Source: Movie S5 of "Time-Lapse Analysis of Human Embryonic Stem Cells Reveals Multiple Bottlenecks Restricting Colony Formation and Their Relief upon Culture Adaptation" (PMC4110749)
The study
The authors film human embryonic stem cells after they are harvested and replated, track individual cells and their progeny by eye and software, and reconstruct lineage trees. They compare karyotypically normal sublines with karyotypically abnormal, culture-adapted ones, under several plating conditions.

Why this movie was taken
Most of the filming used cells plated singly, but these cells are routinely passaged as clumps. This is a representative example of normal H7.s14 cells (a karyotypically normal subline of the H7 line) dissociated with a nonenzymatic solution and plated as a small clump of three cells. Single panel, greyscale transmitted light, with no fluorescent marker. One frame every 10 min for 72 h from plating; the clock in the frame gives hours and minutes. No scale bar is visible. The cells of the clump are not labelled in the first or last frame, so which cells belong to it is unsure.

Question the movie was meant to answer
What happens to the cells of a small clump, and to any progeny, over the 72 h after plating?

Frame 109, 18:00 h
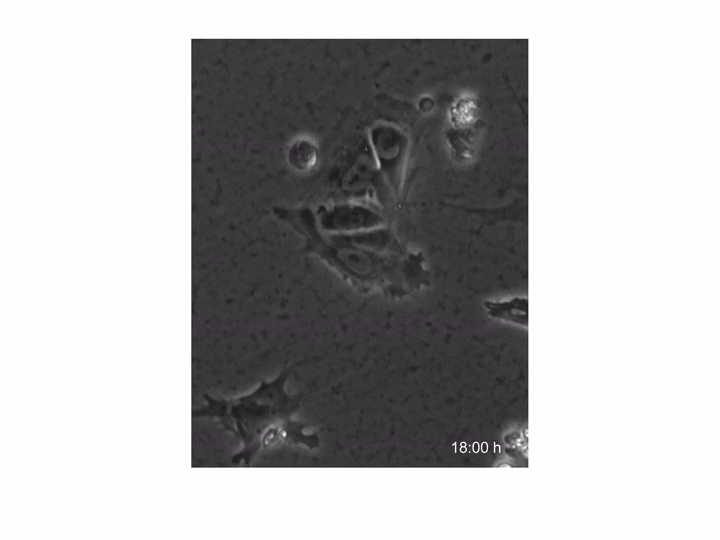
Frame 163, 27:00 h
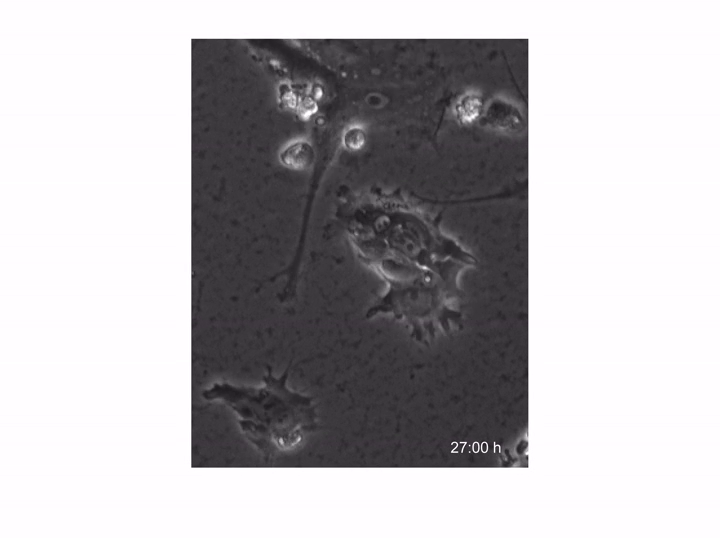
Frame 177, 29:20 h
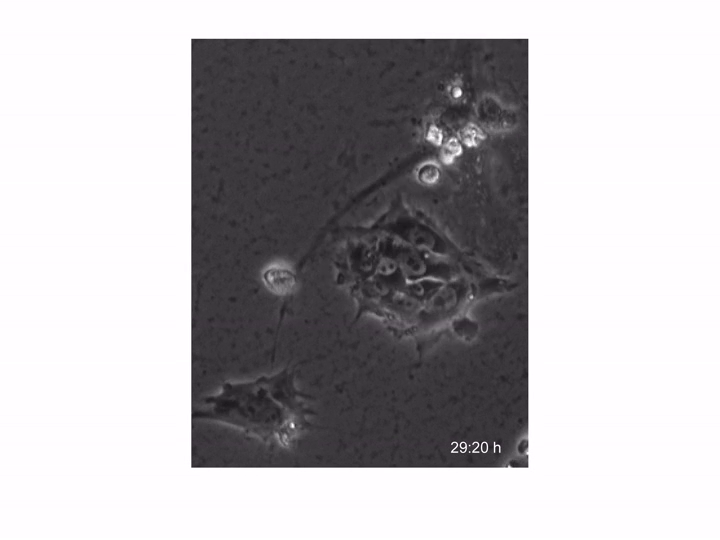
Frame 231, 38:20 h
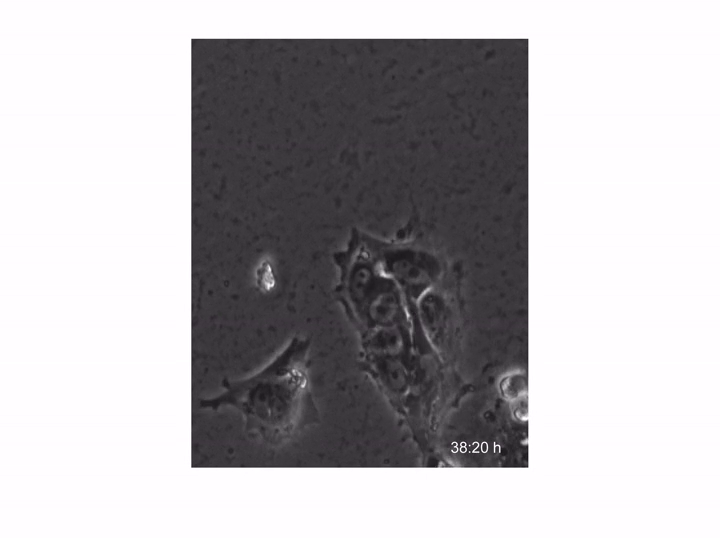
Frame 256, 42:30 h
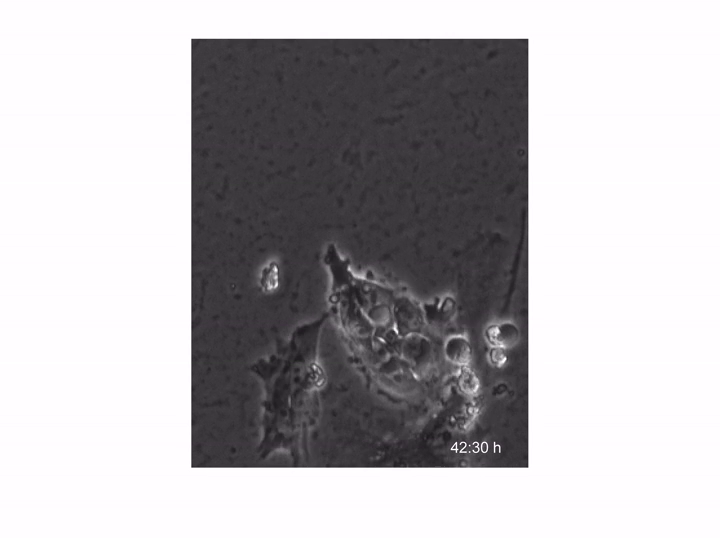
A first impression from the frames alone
Growth looks biphasic: few divisions in the first 38 h, then a large rise despite losses. Seen (from notes): five cells after 10:00, six after 25:00, only six or seven nuclei at 38:20, then roughly fifteen at 72:00 after two recruits and several apparent losses. Known: human embryonic stem cells commonly cycle in well under a day, so most of five cells would be expected to divide between 10:00 and 38:20, yet only one division was resolved. The late rise needs many divisions that were not seen. Inference: either replating delays or arrests many cells before they resume cycling, or the counts are wrong at one end. A post-plating pause would bear directly on what limits recovery of normal cells.

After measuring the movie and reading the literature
No early growth pause shown in the clump
A small clump of human embryonic stem cells seemed to grow slowly and then fast, but divisions had been missed: the authors' own family tree of this movie has 6 of its 15 divisions in the first 38 hours, and it shows no late jump in division rate, although one clump is too few to exclude a modest change.

The question is whether cells of a replated clump hold back for a day and a half before dividing in earnest. The first reader saw five cells after 10 h, six or seven at 38 h and about fifteen at 72 h, and proposed a pause and then a burst.

The limits come first. This is one clump of three founders with 15 published divisions. Of the four divisions the authors place between 10 and 38 h I see one clearly, at 25:00; enlarged frames did not resolve the others. The case rests on nuclear counts and the authors' tree.

Five nuclei are clear at 12:10-15:40. When the colony flattens at 28:40 I count seven, so at least two divisions have happened, one more than was noticed. A bright rounded body at 33:50 is consistent with a death, and at 39:20 I again count seven. A nearly flat count hides births and a loss.

Figure 5B of the source paper is the lineage tree of this movie. Six of its 15 divisions fall before 38 h, four of them in the supposedly quiet window. Digitised, the division rate per cell is 0.022 per hour from 10 to 38 h and 0.024 from 38 to 72 h. Net growth is 0.0167 per hour in the first window and no higher in the second (0.0158 to 69 h, 0.0095 to 72 h). The interval on the rate ratio is wide, 0.30 to 4.84, so a modest change is not excluded. The visible colony at 72 h (about 12-15 nuclei) also contains two neighbours that joined at about 44 h; the tree of the clump itself ends at 11.

Evidence the other way: nothing divides from 9.8 to 24.5 h, and founder 2 first divides at 24.5 h. At the late rate only 1.7 divisions would be expected in 10-24 h, so none is unremarkable (p=0.19). Figure 6G shows that normal cells in contact divide later for the first time than isolated ones, so some contact-linked delay is possible, and already published. But two of three founders divided within 10 h, and the second-generation interval (median 22.3 h) is not longer than the third (26.5 h). Movies S1 and S2 show no shared pause and burst, but are single-cell platings.

What is seen: more nuclei by 28:40 than the reader allowed, and two recruits. What is published: the missing divisions. What is untested: why they were missed, and each cell's cycle position at plating. The biphasic pattern is not supported, the paper's own figure corrects it, and it scores low.

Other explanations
1. A post-plating delay or arrest, then release, of the clump as a whole. About 5%. For: founder 2 of 3 first divides only at 24.5 h; no divisions from 9.8 to 24.5 h; Fig 6G shows that normal cells making contact take longer to first division (median about 17 h, read by eye) than isolated cells (about 8 h), and clump cells are in contact. Against: 2 of 3 founders divide within 10 h; second-generation intervals are not longer than third-generation ones (22.3 versus 26.5 h); the early divisions removed from the reader's count are real in the tree. Delay of founder 2 alone cannot be told from being early in its cycle at plating.

2. Partial synchrony: clusters at 24.5-26.5 h and 41-50 h make growth stepwise. About 25% as a contributing cause, compatible with the best explanation. For: 3 of 4 divisions in the 10-38 h window lie within 2 h. Against: three founders, and later divisions spread from 41 to 69 h. No significance test done.

3. The published tree is wrong in the early window. About 2-3%. For: I could not resolve 3 of its 4 divisions there and count one cell fewer at 28:40. Against: seven nuclei at 28:40 already need more than one division; the 10:00 and 25:00 divisions and the 33:50 bright body match its times.

4. File artefact (missing or spliced frames). Under 1%: 433 frames, no jumps or near-duplicates.

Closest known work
PMC4110749 (source; passages and Figs 2, 4, 5, 6 opened): same movie with a full lineage tree. Same: post-plating re-entry is treated as a bottleneck, and contact goes with later first division (Fig 6G). Differs: the tree shows this clump dividing from about 1 h on, with no biphasic growth claimed.

PMC5428844 (passages opened): single human embryonic stem cells and pairs after replating, with times to first and second division. Same kind of measurement; differs in H9 cells plated singly with ROCK inhibitor for the first five hours, focused on motility.

PMC7391994 and PMC10082014 (abstracts only): a modelling review, and recovery from dissociation through ERK and DUSP6. Not opened.

Nothing is left as new.

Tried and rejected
Duplicate or missing frames: none. Quiet window at 10:00-38:20: contradicted by seven nuclei at 28:40. Direct tracking of the 24.5, 26.5 and 32.1 h divisions in enlarged frames: tried, not resolved. Early versus late division rate: no difference found but low power. Gap test for 10.2-24 h: zero seen, 1.7 expected, p=0.19. First interval longer than later ones: no. S1 and S2 for a shared pause and burst: none, but they are single-cell platings. Automated nuclear counting: not attempted; overlapping unlabelled cells make it unreliable. A second independent observer and a reporter line: cannot be done here.

